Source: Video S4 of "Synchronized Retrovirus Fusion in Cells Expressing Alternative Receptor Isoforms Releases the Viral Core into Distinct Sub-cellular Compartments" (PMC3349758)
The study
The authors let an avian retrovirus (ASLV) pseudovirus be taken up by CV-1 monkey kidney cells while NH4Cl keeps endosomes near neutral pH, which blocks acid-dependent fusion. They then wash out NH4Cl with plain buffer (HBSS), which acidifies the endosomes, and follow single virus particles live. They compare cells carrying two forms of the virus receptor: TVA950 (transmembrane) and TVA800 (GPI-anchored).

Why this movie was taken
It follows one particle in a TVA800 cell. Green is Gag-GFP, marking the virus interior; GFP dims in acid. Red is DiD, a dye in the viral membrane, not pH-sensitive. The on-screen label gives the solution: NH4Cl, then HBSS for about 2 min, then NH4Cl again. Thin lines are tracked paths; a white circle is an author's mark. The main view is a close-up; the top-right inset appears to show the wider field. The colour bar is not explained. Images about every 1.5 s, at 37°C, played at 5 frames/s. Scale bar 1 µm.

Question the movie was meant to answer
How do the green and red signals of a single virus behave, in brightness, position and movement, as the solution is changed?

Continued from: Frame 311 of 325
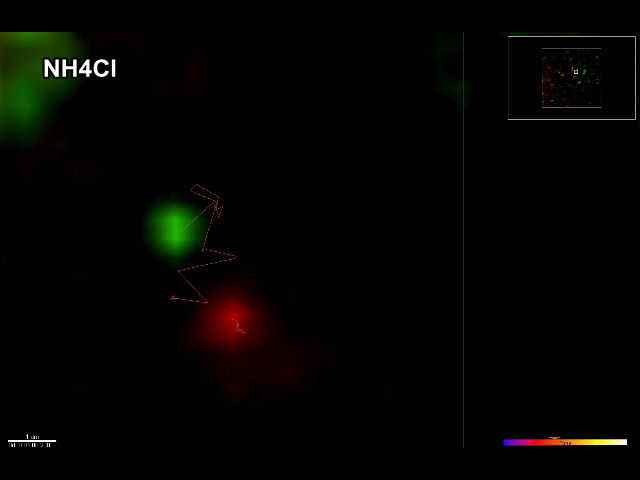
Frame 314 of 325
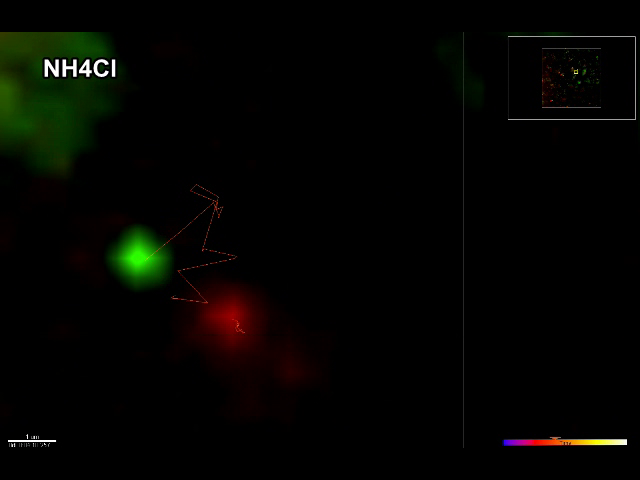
The Gag-GFP core makes a second large step in nearly the same direction as the last, so for once it advances instead of reversing. It moves about 0.8 µm between successive images, and the two steps together form an almost straight run of about 1.5 µm in about 3 s. This makes a short motor-driven run somewhat more plausible, but two aligned steps can also arise by chance in a core hopping between obstacles. Because it travels around its old membrane, the gap stays near 2 µm while the DiD-bearing membrane hardly moves.

Gag-GFP becomes brighter and more compact as the neighbouring cluster changes little, which suggests movement into focus more than a new pH response. The core still carries no detectable DiD. The membrane's DiD stays gathered but at its reduced total, and part of the faint patch beside it condenses into a weak spot, which could be dye-bearing membrane that left it.

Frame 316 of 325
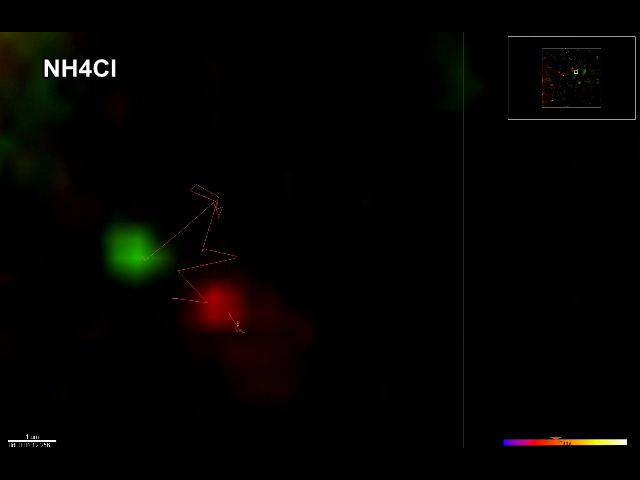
The Gag-GFP core stops again after its two-step run, while the membrane it left makes its largest single move since the split. The core shifts only about 0.1 µm, so the run does not continue. That weakens the case for sustained motor transport and fits another transient catch. The DiD-bearing spot moves about 0.3 µm toward the side the core is on, narrowing the gap to about 1.8 µm. The core's much smaller shift argues against drift of the whole cell, so the spot's carrier is loosely held, not fixed.

DiD in the spot stays compact while the material beside it spreads into a broad, faint patch that is now at its brightest. Spot and patch part slightly, so they behave as two structures: one that keeps concentrated dye and one in which dye is dispersed over about a micrometre. Dye lost from the spot is a likely source of the patch, although a separate labelled compartment is not excluded. Gag-GFP dims and broadens slightly, which suggests movement in depth, since NH4Cl should not quench it.

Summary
Receptor-primed ASLV should wait in neutralised endosomes until acid triggers its envelope protein. In NH4Cl (about the first 50 s) Gag-GFP and DiD stayed bright and overlapping in a confined carrier. On switching to HBSS, Gag-GFP fell at once and smoothly (time constant about 17 s) to under a third of its signal, while DiD at first did not change: acid reached the virus interior. About 75–80 s into HBSS, Gag-GFP parted from DiD over a few seconds and moved about 2 µm away. It stayed dim for some seconds after parting, then brightened about threefold within 3 s, one or two images before the label returned to NH4Cl, and stayed at two to three times its dim level for much of that period. It wandered with pauses, reversals and steps up to about 1 µm while the DiD spot stayed nearly still. The likeliest reading is that the core left its envelope but not an acidic compartment, and that NH4Cl then de-quenched it. No pore opening was seen, and parting of two particles remains possible. Times assume 1.5 s per image; each image is held for two or three file frames, so they are approximate. The last frames are blank.

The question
Largely answered. In NH4Cl the two signals share one confined spot (frames 1–81). In HBSS Gag-GFP dims progressively and selectively (81–146), stays dim (146–209), separates while dim (211–226), then brightens around the second solution change (229–231). It remains brighter and far more mobile than before, with steps of typically 0.3 µm per image against about 0.05 µm for DiD (234–316).

Gag-GFP showed no recovery before or during the split, unlike the core in the companion TVA950 movie, which brightened as it parted in HBSS. Its later rise resembles the rapid recovery of an unfused virus when NH4Cl returns. Flicker from focus, the uncertain label timing and the short window between split and solution change leave late escape into cytosol possible. DiD fell slowly by about 15–25%, perhaps by bleaching, until near the end, when the spot lost about a quarter of its remaining dye to a dispersed patch beside it (301–316).

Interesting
1. The core seems to leave its envelope yet remain in acid. Fusion with a vesicle inside a larger endosome would release it into another membrane-bound space; later work by these authors reports ASLV-pseudotyped cores delivered into vacuoles after NH4Cl arrest and later escaping [PMC4065388]. Moderate confidence that it stays acidic, lower on the compartment. Test with a pH-insensitive core marker beside the pH sensor, labelled endosomal and intralumenal membranes, correlative electron microscopy, and a fusion-defective envelope control.

2. The separated Gag-GFP alternates pauses with long steps, ranging over about 2 µm. A swollen endosome, its own moving vesicle or crowded cytoplasm could each allow this. The pattern is fairly certain, the mechanism is not. Test with faster three-dimensional tracking, nocodazole or actin drugs, and endosomal markers.

3. DiD stays concentrated for about 50 s after the core leaves, then part of it disperses. A small target membrane could hold the dye until it tubulates, or merges with a larger membrane; two labelled structures could also simply part. Fairly confident that the dispersal lasts to the end, low on cause. Test with longer imaging and a limiting-membrane marker.

